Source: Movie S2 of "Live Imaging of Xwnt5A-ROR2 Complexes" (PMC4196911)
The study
The authors fuse the Xenopus non-canonical Wnt ligand Xwnt5A to EGFP, and study its signalling and its relation to the co-receptor ROR2 in cultured cells and in living tissue explanted from Xenopus embryos.

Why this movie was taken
It is part of the basic description of where the tagged ligand is found, here in dorsal marginal zone explants at stage 12 (end of gastrulation). Xwnt5A-EGFP mRNA (150 pg) and Gap43-mCherry (125 pg) were co-injected into the two dorsal blastomeres of eight-cell embryos; explants were cut at stage 10.25. Green is Xwnt5A-EGFP; red is membrane-anchored Gap43-mCherry, a lineage tracer. No tagged ROR2 is listed for this sample. Single merged panel, spinning disc microscopy, optical sections 0.5 µm apart, every 20 s for 2 min at room temperature; 7 frames, clock printed at top left. Whether each frame is one section or a projection is not stated. A scale bar is drawn but its length is not given.

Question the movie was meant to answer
How is the tagged ligand distributed in these cells, and does its distribution change over two minutes?

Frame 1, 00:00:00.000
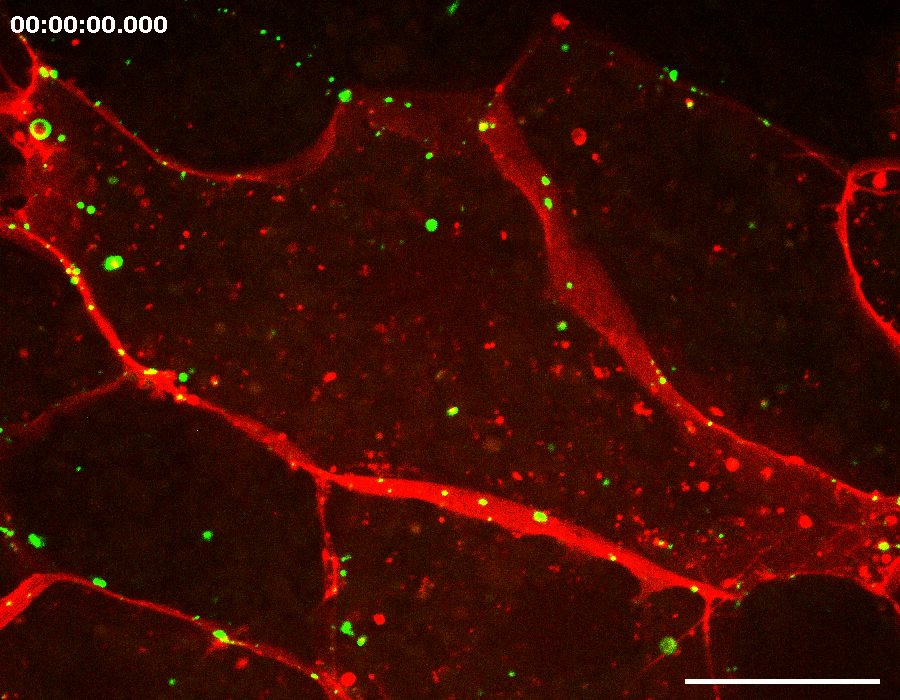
These are dorsal marginal zone cells from a *Xenopus* embryo at the end of gastrulation, when this tissue normally converges and extends by cell intercalation. Wnt5A is a non-canonical Wnt that helps regulate such movements. From other work, Wnts are lipid-modified in the secretory pathway, released poorly soluble, held at cell surfaces by proteoglycans and receptors such as Frizzled and ROR2, and often endocytosed. The movie asks where the tagged ligand sits and whether it moves within two minutes, without added tagged ROR2.

The ligand is now concentrated in discrete puncta rather than spread evenly along membranes. Many lie on cell borders marked by Gap43-mCherry, including broad bands that are probably contacts cut obliquely. Others lie away from borders, apparently inside cells, and one large vesicle carries ligand around its rim. Gap43 also labels many internal vesicles, probably endocytic or secretory, but most lack visible ligand, so the ligand occupies only a subset of compartments. An arc of puncta runs where Gap43 is almost undetectable, perhaps the edge of a weakly labelled or uninjected cell. Because these cells can both make and receive Wnt5A, one frame cannot separate outgoing from internalised ligand, or surface-bound puncta from vesicles just beneath the membrane.

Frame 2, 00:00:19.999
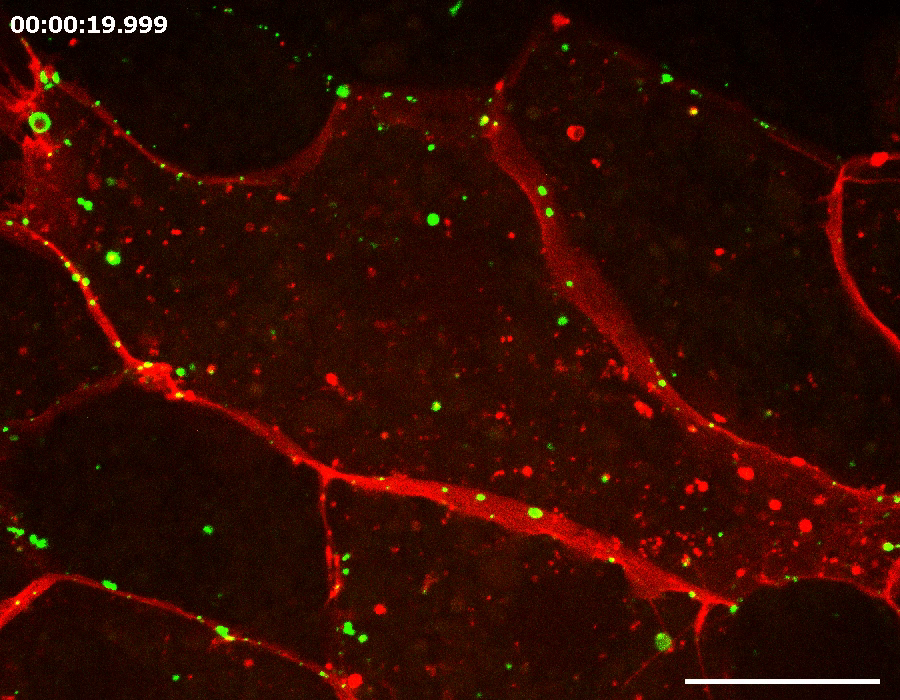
The ligand stays in discrete puncta, and its overall split between cell borders and cell interiors does not change in 20 s. On the broad contacts on either side of the central cell, most puncta keep their order and approximate spacing along the Gap43-marked membrane. They are therefore probably held there, by surface receptors or proteoglycans or in nearly static vesicles just beneath the membrane, and not diffusing freely.

Interior puncta are less uniform: some barely move, while one in the central cell shifts noticeably and two near its upper left edge draw closer together. Many small Gap43 vesicles rearrange too, which fits ongoing membrane traffic, though focal drift could make some appear or vanish. The large vesicle keeps its ligand-rich rim, suggesting ligand bound to or lying against its membrane.

Some borders also shift slightly, so small punctum movements may be cell motion. No punctum can be seen clearly leaving or entering a membrane, so secretion and uptake remain unresolved.

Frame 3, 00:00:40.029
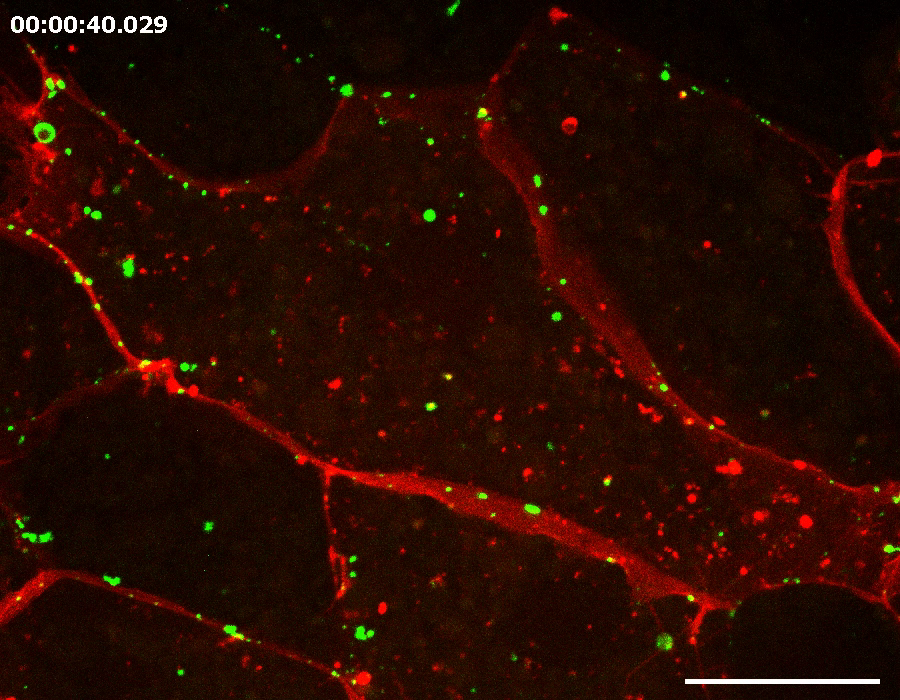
The ligand keeps its punctate distribution while many Gap43 vesicles around it rearrange, so much of the ligand probably sits in or on structures less mobile than the bulk vesicle traffic. At the crowded end of the central cell, Gap43 vesicles change shape and regroup, but the small ligand punctum among them barely moves. Another punctum keeps its Gap43-positive neighbour, suggesting that they share or adjoin one compartment.

Border puncta largely retain their order along the broad contacts. Small spacing changes on the right-hand contact accompany its sideways shift, so the membrane probably carries them as it moves or deforms. At the upper left, the ligand-rimmed vesicle and nearby puncta also shift together with the local membrane. One large interior punctum there moves farther and becomes lobed, and the Gap43 that had lain within it now sits beside it, perhaps through vesicle clustering or transport. The pair that had drawn closer is slightly apart again, giving no evidence of fusion. Beside the junction at the left end of the lower contact, however, two other interior puncta have come into contact, by docking or by overlap. A faint ligand- and Gap43-positive spot in the central cell brightens in both signals, as if coming into focus.

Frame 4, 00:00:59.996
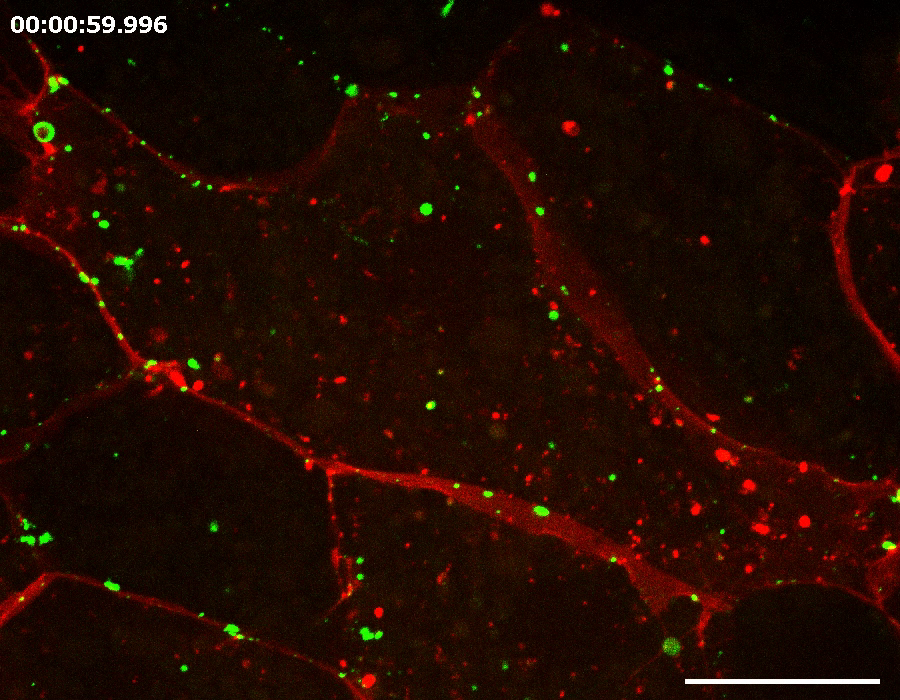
The membranes carry their ligand along as the cells deform slightly. Facing stretches of the contacts on the two sides of the central cell edge toward each other by roughly 5% of their separation, though not near the upper end of the right-hand contact, and the puncta shift with their own contact and keep their order. This supports the idea that they are held at the membrane or just beneath it, though such a small deformation over 20 s cannot be called convergent extension.

Interior ligand changes more. The lobed punctum at the cell's left becomes branched, with a dimmer arm, perhaps a tubulating endosome or a cluster of vesicles separating. The nearby pair travels together and spreads a little, still without fusing, whereas the two puncta that met beside the left junction now form one compact body, through fusion or tight clustering.

Next to them, a large Gap43 vesicle that had bulged from the contact begins to stand apart from it, without visible ligand, while the ligand punctum beside it stays on the border. Membrane uptake would produce this, but so would a vesicle merely lying against the contact. Toward the crowded end, a punctum that had adjoined Gap43 signal now appears without it, so adjacency need not mean a shared compartment. The spot that had brightened dims again, which fits passage through focus. The ligand-rimmed vesicle persists, and no secretion or uptake of ligand is resolved.

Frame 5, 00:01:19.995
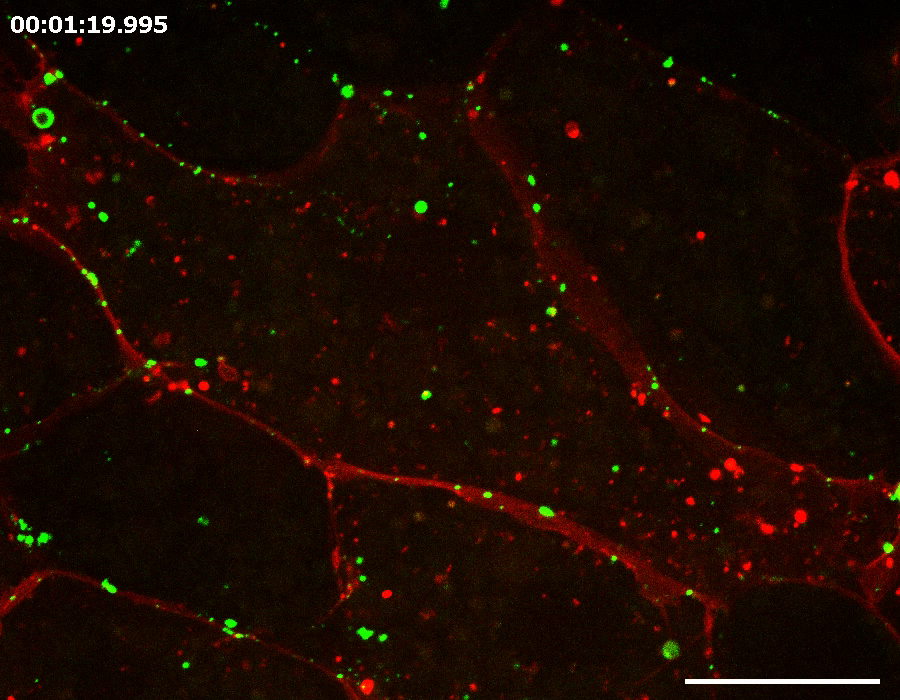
The cells keep most membrane-associated ligand in place while Gap43-marked traffic continues beside it. On the two contacts flanking the central cell, puncta keep their order with only small spacing changes, even though the lower contact's Gap43 band narrows. Beside the right-hand contact, Gap43 vesicles gather close to the ligand puncta without visibly gaining ligand, so proximity alone does not show transfer.

One border departs from this stability. On the contact between the cell at the lower left and its lower neighbour, a large ligand body that had joined the border ligand now stands partly off the membrane, toward the lower-left cell's interior, leaving a thin row of ligand on the border. It may be a vesicle moving inward, or a body beside the contact revealed as the contact tilts. At the left junction, the Gap43 vesicle also draws clear of its contact.

Interior ligand remains less stable. The branched structure at the central cell's left has shrunk to a few dim spots, which could mean a tubular endosome fragmenting, a vesicle cluster dispersing, or simple movement out of focus. Diffuse Gap43-mCherry is now less than half its starting brightness in every cell, a steady loss that EGFP does not share; this is bleaching, and by itself reports no membrane loss or focal change. The nearby pair travels together and stays separate.

A punctum beside the right-hand contact now overlaps the Gap43 signal that previously adjoined it, perhaps through docking, or vertical overlap. The ligand-rimmed vesicle moves but keeps its rim.

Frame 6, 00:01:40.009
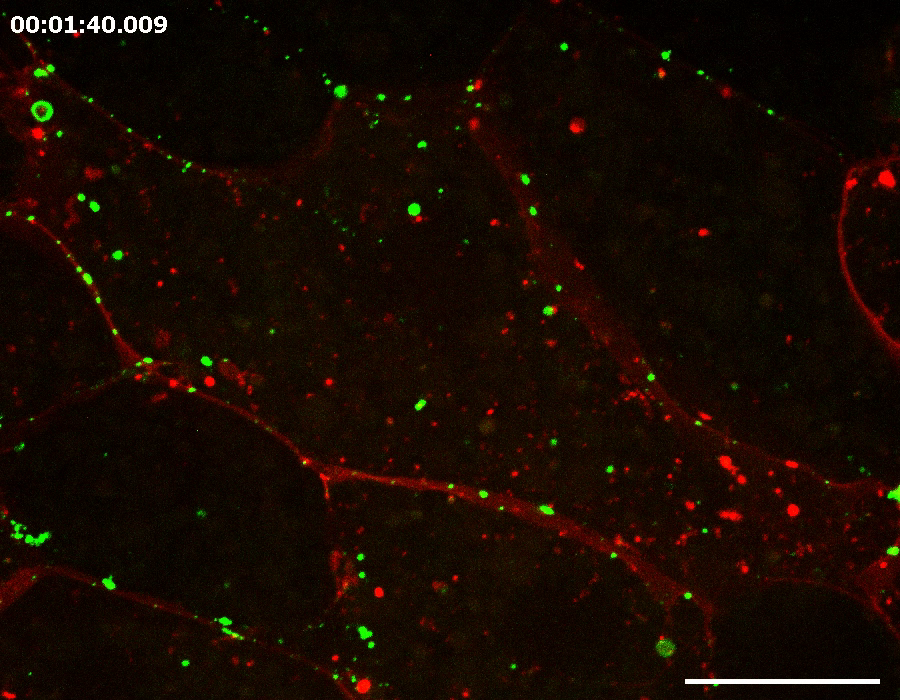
The cells still hold most border ligand in place while Gap43 compartments nearby reorganise. Beside the right-hand contact, the compact Gap43 vesicles give way to a scatter of small, irregular spots, which could be tubulation, fragmentation or dispersal. The brightest ligand punctum there stays on the contact, although its small companions fade, through either merging or loss of focus. On the lower contact, puncta keep their order and nearly their spacing. At the crowded end, Gap43 vesicles elongate and regroup without visibly gaining ligand. On the lower-left cell's lower contact, the large ligand body stands farther off the membrane, while the row of ligand it left keeps its place on the border.

Inside the central cell, the dim spots of the branched structure are gone, and a compact, bright ligand punctum lies close to where they were. If it is the same object, lasting fragmentation becomes less likely than re-clustering or movement through focus. Farther up the right-hand contact, the punctum that overlapped Gap43 now only partly overlaps it, weakening my earlier docking suggestion. The interior pair again travels without fusing, and the ligand-rimmed vesicle persists. Whether the detached body is ligand being taken up is not resolved.

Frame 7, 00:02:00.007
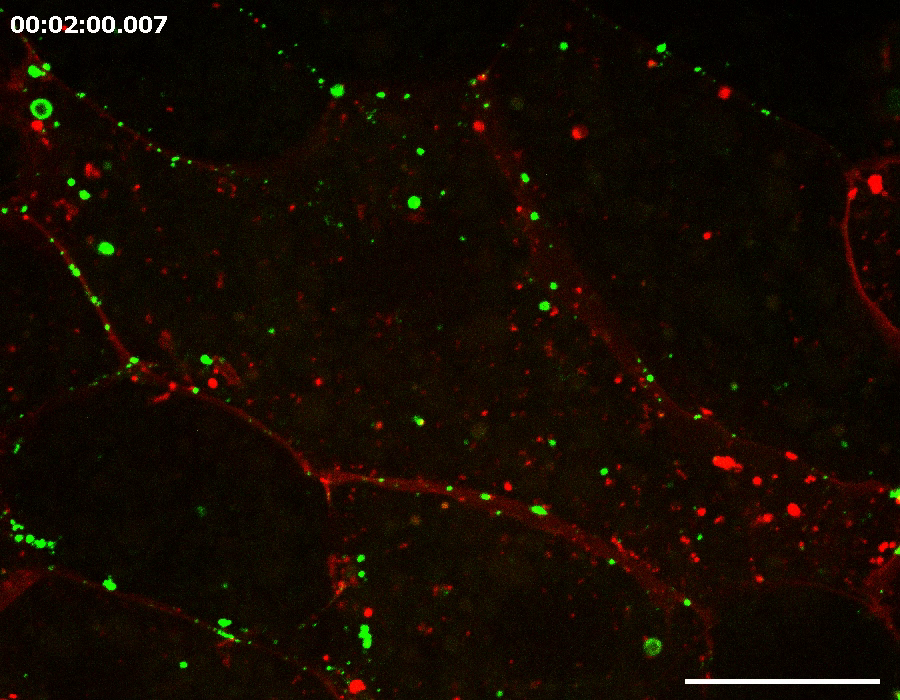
Over two minutes the cells keep the ligand's overall distribution: most border puncta hold their order while interior compartments move and reshape. Small puncta reappear around the bright one on the right-hand contact, so their earlier fading was probably loss of focus, not merging. The punctum at the left of the central cell enlarges again to about the size it had at the start, so the branched structure probably changed shape or turned through the focal plane and did not break up for good. It and the interior pair shift in the same direction as the adjacent contact but roughly twice as far, so the cell carrying its contents explains only part of their motion.

The ligand body on the lower-left cell's lower contact is now about one body width from the membrane, with a clear gap between. It is the best candidate here for ligand leaving a border, but without depth it could be a vesicle passing close beneath a tilted contact.

In the cell below the central one, a vesicle that looked nearly filled with ligand now shows a clear ligand rim. The optical plane may have moved from its cap toward its middle, which would fit ligand at its membrane, as in the first ringed vesicle. At the crowded end, a Gap43 body is elongated, much as it was at 0:40, while a rounder neighbour stays separate. This suggests clustering or reshaping more than a single fusion, and it shows no visible ligand gain. Stable borders do not exclude slower or balanced release and uptake.

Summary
These dorsal marginal zone cells hold Xwnt5A-EGFP in discrete puncta, on membranes and inside cells. Border puncta largely keep their order along the broad contacts beside the central cell from 0:00 to 2:00, even as those contacts shift. Surface receptors or proteoglycans probably hold them, though near-static vesicles beneath the membrane would look the same. One border differs: on the lower-left cell's lower contact, a large ligand body separates from the membrane from about 1:20 and lies about one body width away at 2:00.

Interior compartments change more. A ligand-bearing structure at the left of the central cell becomes lobed (0:40), branched (1:00), a few dim spots (1:20), then compact and close to its first size (1:40–2:00), so it probably reshaped or passed through focus without breaking up for good. A nearby pair shifts together without fusing, while two other puncta beside the left junction join (0:40–1:00) and stay joined. Many Gap43 vesicles rearrange without visibly gaining ligand, and one large one draws away from its contact there (1:00–2:00).

Diffuse Gap43-mCherry fades by about two thirds, at a similar rate in every cell, while EGFP stays steady. This is bleaching, so it reports no membrane loss. Because these cells can make and receive Wnt5A, the puncta may be outgoing, surface-bound or internalised. Release and uptake are never proved, and the small deformation cannot be called convergent extension.

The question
The movie answers the question partly. It clearly shows a punctate distribution: on cell borders, in cell interiors and around vesicle rims, without tagged ROR2 (0:00 onward). Endogenous ROR2 may still contribute. In the same study's stage 10.5 movie of tagged ligand, nearly all the puncta lie on borders; here many are interior, though one field of each, possibly at different depths, cannot show a change with stage.

The overall pattern and the number of puncta persist for two minutes. Compare the lower contact at 0:00 and 2:00 for stability, the interior structure at 0:40, 1:00, 1:20 and 2:00 for local change, and the lower-left cell's lower contact at 1:00 and 2:00 for possible exit from a border. At 20 s intervals, without known depth, the movie cannot distinguish surface from submembrane ligand or exclude balanced exchange.

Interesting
1. Two large vesicles carry ligand rims, one throughout and one clearly only at 2:00. Ligand may bind the limiting membrane, perhaps through its lipid or a receptor. I am confident of the first rim and moderately so of the second; their identity is unknown. Fine, straight Gap43 threads run to or across the second (0:00–1:20). They could be protrusions or membrane folds, so this body may lie at the cell surface. In zebrafish, Wnt5b travels with Ror2 on cytonemes (PMC10764289), but no ligand is seen moving along these threads. Z-stacks with Rab5, Rab7 and a surface stain would test this.

2. Many Gap43 vesicles lack visible ligand, including the one that draws off its contact. The ligand may be sorted away from them, or acidity may weaken EGFP while mCherry survives; EGFP still emits weakly near pH 6 (PMC4207750). The separation is clear, its cause is not. An acid-resistant tag on the ligand, or neutralising the compartments with bafilomycin, would distinguish these.

3. Puncta persist along an upper edge with almost no Gap43. Ligand may have reached a neighbour that does not make it, but weak labelling of a producing cell is equally possible; confidence is low. Expressing ligand and a differently coloured membrane marker in separate blastomeres, then staining surface EGFP without permeabilisation, would test transfer.

4. The ligand body that leaves its border could be uptake, or a vesicle beside a tilting contact. I am confident that the gap opens, not of its cause. Faster z-stacks with a surface-only label on the ligand would decide.

